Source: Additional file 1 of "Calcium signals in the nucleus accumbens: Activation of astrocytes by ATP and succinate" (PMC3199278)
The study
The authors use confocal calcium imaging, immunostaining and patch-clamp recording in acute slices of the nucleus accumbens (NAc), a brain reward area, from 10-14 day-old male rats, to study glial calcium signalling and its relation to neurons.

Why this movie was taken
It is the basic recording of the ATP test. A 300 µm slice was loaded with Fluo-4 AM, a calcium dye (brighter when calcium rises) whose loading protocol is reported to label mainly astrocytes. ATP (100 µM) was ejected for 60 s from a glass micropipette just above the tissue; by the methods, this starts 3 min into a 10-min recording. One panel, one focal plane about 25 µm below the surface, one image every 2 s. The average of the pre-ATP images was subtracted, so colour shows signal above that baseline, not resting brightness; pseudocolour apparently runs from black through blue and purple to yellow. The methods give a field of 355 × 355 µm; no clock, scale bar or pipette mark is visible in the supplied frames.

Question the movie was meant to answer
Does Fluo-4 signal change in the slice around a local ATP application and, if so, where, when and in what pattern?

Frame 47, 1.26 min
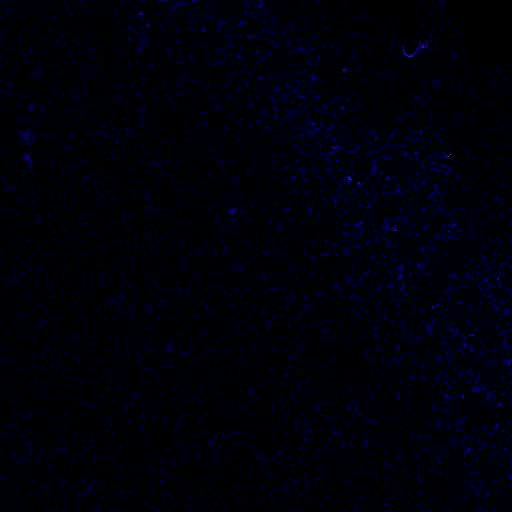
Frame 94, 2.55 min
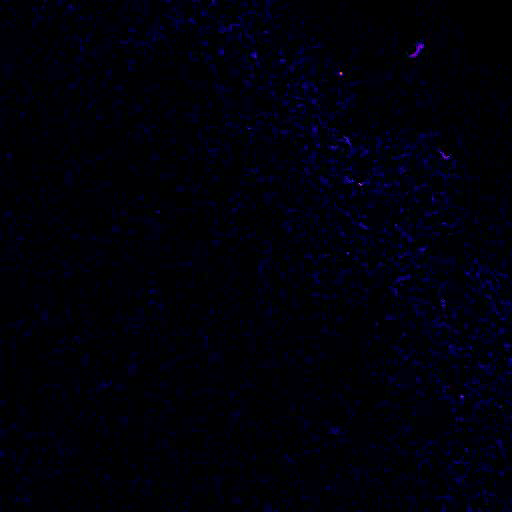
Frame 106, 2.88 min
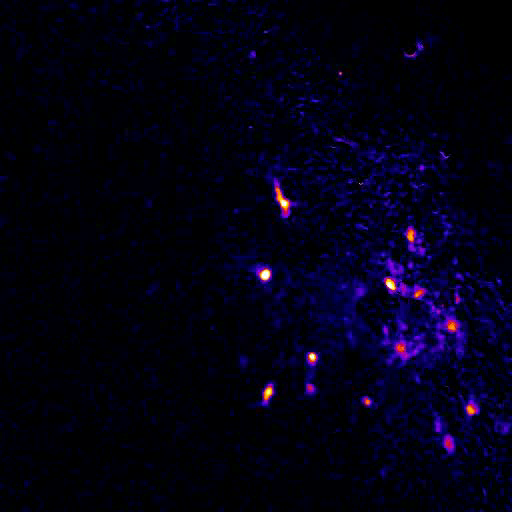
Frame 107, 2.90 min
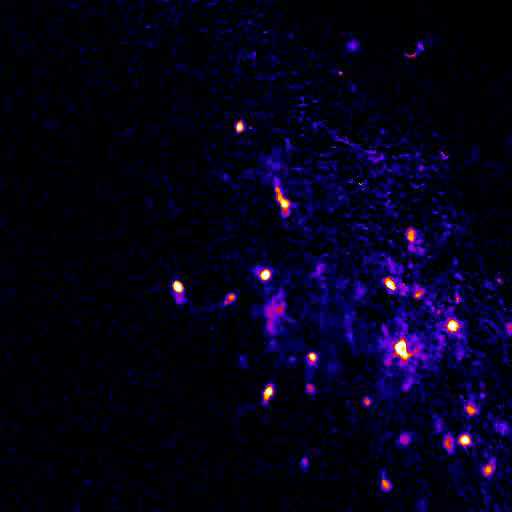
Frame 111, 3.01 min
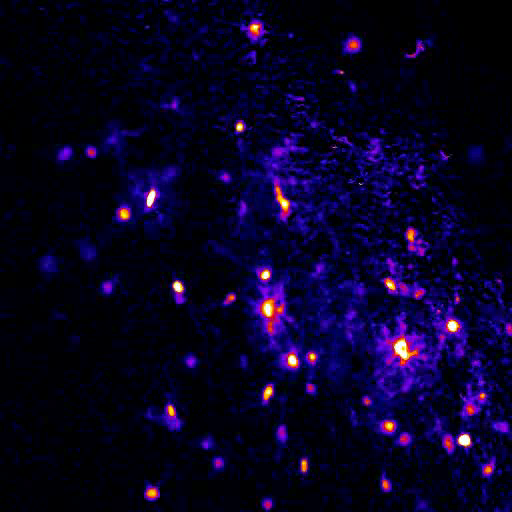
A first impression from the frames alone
One cell shows several spatial forms of calcium event. Frames: at about 1.0 min the event starts in a patch beside the soma and stays asymmetric. Near 7.89-8.00 min soma and a surrounding branched halo rise together. Later events, near 9.0-9.25 and 9.5-9.65 min, are almost confined to the soma. The cell is also among the last to answer ATP. Event spacing after 7.89 min shortens. Inference: the initiation site may move between processes and soma as stores deplete or receptor drive changes. A small focus shift near 6.74 min could change how much of the arbor is visible, and weaker events would hide their halo.

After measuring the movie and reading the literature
One glial calcium event started beside the soma
In one of seven calcium rises of a single, probably glial cell in a rat brain slice, a faint patch about 13 micrometres away lit up just before the cell body; the other six showed no such early patch, and we cannot tell whether the patch belonged to that cell.

What cannot be settled comes first: a single focal plane, with no cell fill or marker, cannot show that patch and soma are one cell, and nothing here tests store depletion or receptor drive. The patch-first pattern was seen in one of seven rises of one cell, and the same test in 56 other cells during ATP gave fewer hits than sham points (10 of 56 against 142 of 400). It should not be generalised.

Most cells here are quiet until ATP arrives. One cell at the far left fires at about 1 min, is the last of 103 detected cells to answer ATP, fires again at 7.89 min and stays active to the end. The first reader saw three spatial forms. The pixels support one clear difference.

In the first event, a faint patch about 13 µm away lights up one image before the soma, at 12.8 units against at most 7.8 for similar shapes in quiet frames. It is still at 9.2 when the soma is back to baseline. It has its own time course, and noise or compression is an unlikely source.

In the ATP and 7.89 min events the far patch is no brighter than its surroundings. At 7.89 min soma and halo appear in one image, so their order is unknown. The supposed soma-only late events are mostly weaker versions of that event, with the same halo shape (r 0.86-0.90) and near-halo levels matching other spontaneous events at equal soma brightness. Their intervals, 31, 9, 6 and 14 frames, do not steadily shorten.

The favoured reading, at about 45%, is a process-first event followed by body-centred ones. The patch's silence in later events fits a neighbouring cell almost as well (30%). Tissue drift in the first minute could have moved a process out of plane (20%). Event 1 also sits inside the subtracted baseline, which would hide about 2.7 units at the patch, too little to hide a patch as bright as the first but enough to hide a weak one.

All seven figures were viewed; none shows these events or compares soma with process, and the passages read do not discuss them. About one active cell per slice without drug is in line with the control bar of Figure 5D. Process-first events that reach the soma, and others that fade, are documented in hippocampal astrocytes (PMC11089000) and process-to-soma spread in cortex (PMC10278990). What is left is at most one NAc example of a known kind. Fast volumetric imaging of filled single cells would decide it.

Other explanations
1. The patch is a neighbouring cell or its process, with coupling or coincidence (about 30%). For: own time course; not specifically active in the ATP or 7.89 min events. Against: the soma follows it one image later and the two touch at peak. Not excluded.

2. The same process takes part every time but drift moved it out of plane after event 1 (about 20%). For: measured drift in the first minute. Against: soma stayed within about 1 px and the near halo kept its shape. It could explain later absence, not the lead and persistence within event 1.

3. Compression pre-echo or noise (about 5%). For: visible blocks and repeated frames. Against: an echo should show the brighter soma first, and the patch outlives the soma.

4. Baseline subtraction: hides about 2.7 units at the far patch. Too small to hide 9-16 units, but weak late patch signal could be lost. A contributor, not a full account.

5. Separate soma-only late form: not supported; the near halo follows soma amplitude among spontaneous events.

6. Store depletion or receptor drive moves the origin: untested.

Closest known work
Nearest: PMC11089000 (opened), adult mouse hippocampus in vivo, GCaMP. Same: calcium often starts in distal processes and reaches the soma seconds later; some events fade before the soma; some activity does not fit this pattern. Differs: region, age, awake animals, 82 astrocytes in one analysis.

PMC10278990 (opened), mouse somatosensory cortex in vivo. Same: processes first, then soma, with soma oscillations during raised calcium, like the late ripples. Differs: evoked by locomotion.

PMC387267 (opened), juvenile rat cortex in vivo. Same: Fluo-4 AM, age, spontaneous events. Differs: somatic areas measured.

PMC3893197 (opened), mouse striatum slices. Same: spontaneous slow events in astrocytes. Differs: soma regions only.

PMC6628279 (opened), NAc astrocytes in slices. Same: region, soma and process traces. Differs: opioid-evoked.

Not opened (search results only): PMC8216559, PMC8533159, PMC5660282.

Left as new: at most one NAc example, with the patch's cell of origin unknown. My ten searches found no map of changing origin across events of one NAc astrocyte.

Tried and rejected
- Halo as simple scaling with the soma: rejected for the separate patch (15.3 in event 1 against 2.8 and 4.4 at soma 125-160), adequate for the near halo of spontaneous events.
- Patch as random noise: rejected.
- Soma-only late events: not supported.
- Steady shortening of intervals: rejected (31, 9, 6, 14 frames).
- Late ATP response from distance alone: not sufficient; residual 9.7-11.8 frames against SD 4.1-4.6, source position estimated by eye.
- Focus jump near 6.74 min: not supported.
- Patch-first pattern as a general feature of this slice: not supported; 10 of 56 cells against 142 of 400 sham points. The sham rate is high, so the test is blunt during the ATP wave.
- Order of soma and halo at 7.89 min: not resolvable at this frame rate.
- My first version of the cross-cell test returned no output; it was split and rerun.

